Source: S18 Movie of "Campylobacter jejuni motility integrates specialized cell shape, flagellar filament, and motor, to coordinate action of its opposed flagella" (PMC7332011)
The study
The authors fluorescently label the flagella of C. jejuni, a bacterium with one flagellum at each pole, and use video microscopy to ask how the two flagella are coordinated during swimming. The normal filament (a helical propeller) is built from two very similar flagellins: FlaB near the cell and FlaA for the rest.

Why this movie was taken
It is part of a test of the mechanical properties of filaments made of a single flagellin. This strain makes filaments only of FlaA carrying a cysteine (S397C), labelled with a DyLight maleimide dye, so the bright signal is filament. Motors were paralysed with 50 µM CCCP in PBS, and cells were left to adhere to the glass of a flow chamber. A syringe pump drove buffer through it (about 4.6 mm/s). Epifluorescence, 100× objective, greyscale, single panel, one frame per second for about 43 s. The field is 10.8 × 4.2 µm; no scale bar or clock is known. When flow was on or off is not stated. A companion movie shows all-FlaB filaments.

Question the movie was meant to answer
How does a filament made only of FlaA respond to fluid flow, and does its length or shape change?

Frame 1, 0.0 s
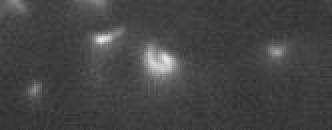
The objects here are flagellar filaments of *C. jejuni*, built only of dye-labelled FlaA; the cell bodies carrying them are unlabelled and unseen. In a swimming cell, proton flow through the motor at each pole turns a hook, and the hook turns the filament, a helix stiff enough to convert rotation into thrust. In bacterial flagella generally, that helix arises because some flagellin protofilaments pack slightly shorter than others, and enough force can switch subunits and give a new helical form. CCCP has collapsed the proton gradient, so any change of shape should come from fluid drag, elasticity or thermal motion, not motor torque. The test is whether an all-FlaA filament holds its helix, stretches like a spring or changes form when buffer pulls on it.

The central filament is now compact, its signal curving into a hook-shaped arc only about 1 µm across. It is not drawn out along one direction, so it is probably under little drag, with flow off or weak, though one frame cannot prove that. The arc may be a helical turn seen obliquely or a coiled filament. The nearby short streak and small spots are probably other filaments, partly out of focus or broken. Which end of the central filament is anchored is not yet visible.

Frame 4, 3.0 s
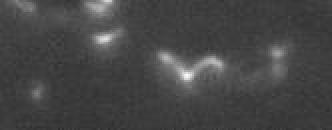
Flow has probably just come on, and drag has drawn the central FlaA filament out downstream. The filament only wobbles as a compact coil for the first two seconds, then within one frame interval spreads into a wave about 2.2 µm long, roughly twice its earlier extent. In the same second a dim haze appears beyond its free tip, and the far signal gains a second lobe and nearly doubles in brightness, so more labelled material has been carried downstream with it. In the companion all-FlaB movie, each cell is held by one filament, with its body and opposite flagellum trailing; the haze and new lobe are probably the body region and second flagellum of this cell, although a defocused continuation of the same filament remains possible. The other pieces move by less than 0.2 µm, so the whole field has not shifted, and the upstream end is probably the held one.

The filament is pulled out but not straight: crest and trough lie about 0.8 µm apart, or 1.6–1.7 µm per wave, so it keeps a helical shape under load. With motors paralysed, drag is the likely force. The compact form could have been a helix seen end-on that has tipped over, a spring now stretched, or a coil whose flagellin subunits switched packing. Recoiling when drag falls would show reversibility.

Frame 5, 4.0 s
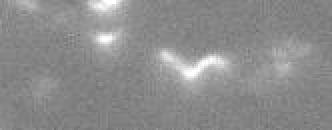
The FlaA filament holds its drawn-out helical shape while its neighbours are still being pulled downstream, so flow is probably still acting. The large extension was over within one frame interval. The upstream end stays almost in place, while the trough and the downstream tip sit only about 0.1 µm farther along, which fits a filament held upstream and stretched a little more, although the shift is close to the blur.

The far signal spreads roughly 0.6 µm farther downstream and the lower spot follows by about 0.2 µm. These unequal shifts in one direction suggest drag on separately held filaments, not a moving field. The far signal looks diffuse because it is moving during the exposure, perhaps also because of focus.

Nothing here suggests a further switch in flagellin packing: the bends persist with nearly the same spacing and height. The stronger glow comes with a brighter background, so it does not mean more filament.

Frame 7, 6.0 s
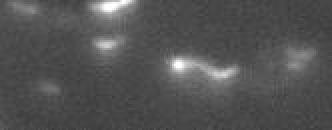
The FlaA filament has probably rolled about its long axis while staying drawn out. Where it had a crest it now dips, and the trough has moved about 1 µm downstream, while the whole filament still spans about 2.4 µm and its ends moved only about 0.3 µm. A rigid slide would carry all parts equally. At 5.0 s the filament is smeared, with traces of both bend patterns, so it was moving during that exposure. With motors paralysed, flow past a chiral helix can twist it passively; thermal motion or a shifting cell body could contribute.

The bright upstream spot is probably a stretch seen nearly end-on or folded over itself. The wave downstream is shallower, as in a more open helix, though too few bends show to measure pitch. The upstream end has itself moved downstream by about 0.2–0.3 µm, and the lower spot has swung round to lie along the same direction. The pieces are therefore probably still settling against the drag, with some give where each is held.

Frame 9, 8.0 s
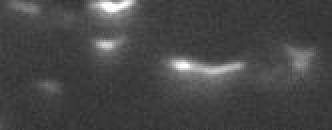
Drag draws the FlaA filament out further: its bends flatten as its span grows from about 2.4 to 2.6 µm, roughly 17% more than when it was first extended. The distal tip gains about 0.2 µm while the upstream end is steady, and the drop from the bright upstream part to the trough falls from about 0.3 to 0.2 µm. The length along the visible path hardly changes between 3 and 8 s, at about 2.5–2.6 µm, so the gain fits a helix being opened out and not a lengthening of its flagellin material.

Stretching is not the whole story, because the trough moves about 0.25 µm upstream, whereas stretching from an upstream anchor would carry it downstream. A further turn about the helix axis can shift a bend that way, but a turn alone would not lengthen the span, so the two probably act together. A local change in flagellin packing could also flatten the filament, and one shallow bend cannot exclude it.

The steady upstream end supports attachment there. The far signal changes shape, and faint haze still links it to the tip, as expected if the rest of the cell trails in the same flow.

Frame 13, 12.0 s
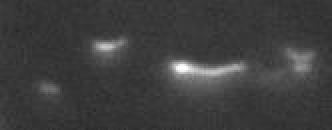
The FlaA filament has settled into a steady drawn-out state. Over four seconds its ends, shallow trough and span of about 2.6 µm stay the same to within about 0.1–0.2 µm, close to the scale of the blur. If flow is still on, drag and elasticity are balanced, with no slow creep in length and no visible progressive change in flagellin packing. The stable bend also shows that the earlier rolling was not continuous rotation, as expected with paralysed motors.

The main change is at the edge of view, where the flow has probably torn another cell off the glass. A faint streak and the dim haze joining it to a bright arc vanish together within the first second, as the arc loses its upstream part. The shortened arc stays for about two seconds, dims by 11 s and is gone at 12 s. Streak, haze and arc resemble two flagella on either side of an unseen body, so the cell was probably lost first and an attached filament piece later; swinging out of view remains possible. Bleaching is unlikely, since the central filament keeps its signal. The haze between its tip and the far signal persists.

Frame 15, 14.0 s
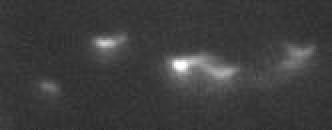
The FlaA filament has left its steady state: it shortens from about 2.55 to 2.4 µm and its bends deepen, probably a partial recoil as the drag weakens, combined with another turn about its axis. At 13 s it still lies in one shallow dip. One second later a crest stands downstream of the bright upstream end, the trough is about 0.2–0.3 µm farther downstream, and the tip has drawn back by about 0.2 µm. Recoil alone should carry the trough upstream with the tip, so a turn of the helix is probably needed too.

The crest now sits about 0.4 µm above the trough, so the helix was not permanently flattened by flow. Crest and trough are about 0.7 µm apart, or roughly 1.4 µm per wave, a little tighter than the 1.6–1.7 µm seen at 3 s. A spring under less load would do that without a change in flagellin packing, though blur makes pitch unreliable.

The upstream end barely moves, again favouring attachment there. In the same second the far signal's lower lobe slews back and trails toward the tip through the haze. That supports its being connected to the central filament, probably as the second flagellum of the same cell.

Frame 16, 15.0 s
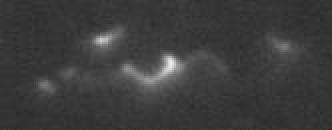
The drag on the FlaA filament has probably reversed, and within one second the filament has swung across its held end to the formerly upstream side. A well-defined bend about 0.5 µm deep now reaches about 1.5 µm beyond the old upstream end, so that end was the pivot. The haze and the extra lobe by the far signal vanish together, while a new haze and small spot appear beyond the free tip on the other side. The rest of the cell has therefore probably swung over with the filament; cells in the companion all-FlaB movie hop across their held filaments in the same way.

A dim wave still lies on the old side. It is probably the filament's earlier position caught in the same exposure, so it should not be added to the length. It ends about 2 µm from the old upstream end, against about 2.5–2.6 µm in the steady state, and it has a tall crest. The filament had therefore probably recoiled further before it swung, as an elastic helix would.

The nearest neighbour and lower spot move only about 0.1 µm so far, and the far signal about 0.4 µm, so a shift of the field is unlikely. The deep bend shows that loading did not permanently straighten the helix.

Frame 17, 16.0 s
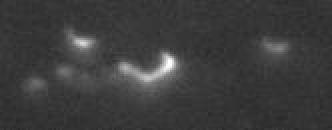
The reversed drag now governs the whole group. The nearest neighbour follows the central filament a second later: its bright part shifts about 0.7 µm toward the formerly upstream side, and its faint tail flips from pointing downstream to pointing upstream. The far signal and the lower spot also shift that way, by about 0.2–0.3 µm, while the central filament's held end stays put. Rolling of single filaments would not align them like this, and unequal shifts argue against stage drift. The common response after the swing favours reversed flow, although a slack period in between is possible.

The central filament's bend keeps its width and depth to within about 0.1 µm, so the FlaA helix reached this shape quickly, with no further sign of a packing switch. Its bright end sits where the old upstream end was, which supports attachment there. The small spot beyond the free tip brightens and moves about 0.2 µm farther in the new direction, and the haze still joins the two. This fits the body and second flagellum settling into line with the flow. The dim wave on the old side is gone, as expected for a position left behind.

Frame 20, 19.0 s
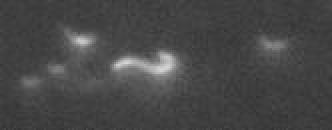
Reversed drag is drawing the FlaA filament out again, and it has probably rolled about its axis as it lengthens. Its free tip advances about 0.2 µm in small steps while the bend shallows from about 0.5 to 0.25 µm, so its span grows from about 1.9 to 2.1 µm. The small spot beyond the tip advances by the same 0.2 µm, so the two are probably parts of one cell pulling on the held filament.

The trough moves about 0.35 µm the other way, toward the anchor. Stretching alone would carry both the same way, whereas a turning helix can shift its bends along its length. A crest now stands near the tip, about 1 µm from the trough. That implies a full wave near 2 µm, somewhat longer than before, as a stretched spring should be; blur limits this, and no switch in flagellin packing is needed.

The anchor end stays put but curls into a tight hook, perhaps where the filament bends back from a stretch still stuck to the glass and facing the old flow. Continued lengthening, with the neighbour's tail still swung over, favours reversed flow over slack.

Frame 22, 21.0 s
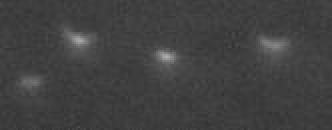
The flow has probably torn the cell away, leaving only a short piece of its FlaA filament on the glass. For the first second the filament only straightens: its bends become shallow, and tip and small spot each advance about 0.1 µm, as if drag were still pulling. Within the next second the distal wave, the haze beyond it and the small spot all vanish together, leaving a spot about 0.6 µm long at the anchor end. Their shared loss fits one connected object, probably filament, body and second flagellum, leaving at once.

The far signal is undiminished and the nearest neighbour, though dimmer by about a quarter and slightly turned, stays in place. Bleaching or a field-wide loss of focus therefore cannot explain it. A cell swung far from the glass could also vanish, so loss is likely but not proven.

The remaining spot sits on the arm of the former hook. If the filament was stuck to the glass by its far part, as in the companion movie, this is probably a distal fragment and not a basal stub. A break or peeling at the tight bend is plausible; a separate filament hidden beneath is also possible. This is not evidence of shortening or a packing switch.

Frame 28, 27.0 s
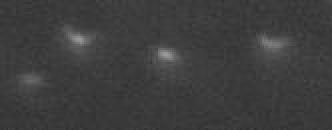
The cell has not come back, so it was most likely lost, leaving a short attached piece of FlaA filament. Over six seconds no wave, haze or small spot reappears on either side of the anchor. A thermal excursion out of focus should have brought some of it back by now, though a cell held steadily away from the glass by flow is not excluded. Recoil of the whole filament into a tight coil is unlikely, because the remaining spot carries only about a fifth of the earlier signal.

The attached piece keeps its length of about 0.6 µm and, apart from small fluctuations, its tilt. It is shorter than one helical wave, so it offers little drag and cannot report on helix shape or flagellin packing. The neighbours also hold their shapes, and the nearest one's tail remains swung over, suggesting steady conditions without showing whether flow is on. The signals fade by about a tenth, through focus or bleaching. No regrowth is seen, and none is expected from a severed piece: flagellin export needs the cell's export apparatus and its proton motive force (PMC7911332), which CCCP collapses.

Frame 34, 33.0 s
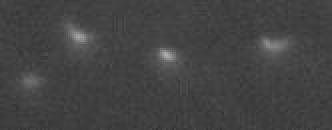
The attached pieces begin to turn slowly, probably because the drag on them is easing or their hold on the glass is creeping. Over six seconds the nearest neighbour's tail swings from about 20° to 30° away from the flow axis, and the short central piece tilts from about 16° to the low twenties. Both turns are gradual and in the same sense, which thermal jitter alone would not give, although each second's change is within the scatter. The neighbour's tail stays on the side it took when the load reversed, so there is no new reversal.

The central piece keeps its place and nearly its length, at about 0.5–0.6 µm, and shows no regrowth. The far filament keeps a shallow bend whose arms vary in brightness, as small rolls or focus would produce. The long FlaA filament has now been missing for twelve seconds, with no haze on either side of the anchor, which further favours loss of the cell over a brief swing out of focus. These pieces are too short to test helix stretch or a flagellin packing switch.

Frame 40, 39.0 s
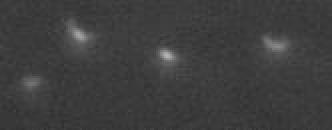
The attached filament pieces keep relaxing slowly away from the flow axis. The nearest neighbour's tail steepens further, from about 30° to nearly 40°, while the central piece reaches nearly 30°. The far filament draws in, its extent falling by several per cent since 33 s. Three separately held pieces changing together fits easing drag, with short elastic filaments swinging or recoiling toward their unloaded shape; creeping adhesion or a small change of focus could contribute, since signals also sharpen slightly. Second-to-second flicker of the tail and the far arms is probably thermal bending, rolls or focus. Paralysed motors would not be expected to drive any of this.

The tail has not swung back across, so the load has eased at most and not reversed again. The long FlaA filament has now been missing for eighteen seconds, so loss still fits best, and no wave or regrowth appears beside the attached piece. These short pieces show that the filaments still respond elastically, but they are a weak test of length change: the evidence on FlaA's stretch under flow rests on the long filament before 21 s.

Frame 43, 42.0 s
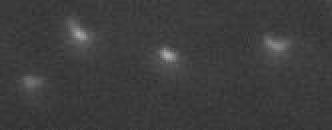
The attached pieces end the movie turned farther from the flow axis than when the cell was lost, though these last three seconds add little beyond scatter. The neighbour's tail now stands at about 40°, against 20° at 21–27 s, and the central piece at about 30°, against 15°. Their slow shared turn fits easing drag, but without a flow record it could also be creeping adhesion. The tail remains on the side it took at the reversal, and the long FlaA filament is still absent.

Overall, the long FlaA filament opened out under drag from about 2.2 to 2.6 µm as its bends flattened, drew back to about 2.4 µm with deeper bends at 14 s, and was drawn out again after the load reversed. Its wave stayed near 1.4–2 µm throughout. That fits an elastic helix that stretches, partly recoils and rolls, pivoting where it is held on the glass. The movie shows no clear flagellin packing switch, but it never shows a return to the initial compact form and flow timing is uncertain, so a switch during the first extension cannot be excluded.

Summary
In *C. jejuni*, polar motors use proton flow to turn helical flagellar filaments, whose stiffness converts rotation into thrust. Here CCCP has paralysed the motors, so fluid drag, elasticity and thermal motion probably shape the dye-labelled, all-FlaA filaments. The central filament stays compact, about 1 µm across, until about 2 s. By 3 s it has drawn out to about 2.2 µm, probably because flow began, with a haze and a second lobe beyond it that are probably the rest of the same cell. Between 3 and 8 s it lengthens to about 2.6 µm as its bends flatten and it rolls, then holds until 12 s. At the edge of view another cell is probably torn off from 9 s. At 14 s the central filament partly recoils, and at 15 s it swings across its held end, followed by its neighbours at 16 s, so flow probably reversed. It is drawn out again until 20 s. At 21 s filament, haze and distal spot vanish together, probably as the cell is lost, leaving a piece about 0.6 µm long. From about 27 s the remaining pieces slowly turn away from the flow axis, as if drag were easing.

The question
The movie answers this in part. The all-FlaA filament extends under flow without straightening fully: its span grows about 17% between 3 and 8 s while its bend height falls from about 0.6 to 0.2 µm and its visible path length hardly changes. The response is at least partly reversible, with the span back to about 2.4 µm and deeper bends at 14 s, and about 2 µm in the dim trace left at 15 s. That last value against 2.5–2.6 µm gives roughly 30%, in line with the authors' legend, which reports up to about 30% for all-FlaA and about 10% for all-FlaB; the dim trace is a weak basis. After reversal it extends again, from about 1.9 to 2.2 µm by 20 s. Wave spacing stays near 1.4–2 µm, with no clear lasting change. Opening of an elastic helix explains this best, with rolling shifting the bends. Tipping, unwinding or a flagellin packing switch could contribute to the first extension at 2–3 s, and the compact form never returned. The loss at 21 s is not shortening.

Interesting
1. The filament, haze and distal spot leave together between 20 and 21 s, and the edge cell lost its streak and haze together at 9 s, leaving a filament piece for a time. Cells probably tear off while stuck filament fragments stay. I am fairly confident of loss and unsure where the break lies. Labelled cell bodies and counting breaks in FlaA, FlaB and wild-type filaments under stepped flow would test it.

2. Bends shift along the filament in steps (6, 14 and 18 s) despite paralysed motors. Flow may twist the helix against its stuck end, or a paralysed motor or hook may let it turn. I am moderately sure of rolling and unsure of its source. Fast three-dimensional imaging, with motor-locked mutants and fixed cells, could separate these.

3. The filament folds across its held end within about a second at 15 s and then curls there into a tight hook. Since it is probably stuck by the filament and not by the cell, the FlaA filament itself would have to bend sharply. All-FlaB cells in the companion movie also cross over their held ends, so this flexibility need not be special to FlaA. Measuring bend radius at reversal in both strains would tell.

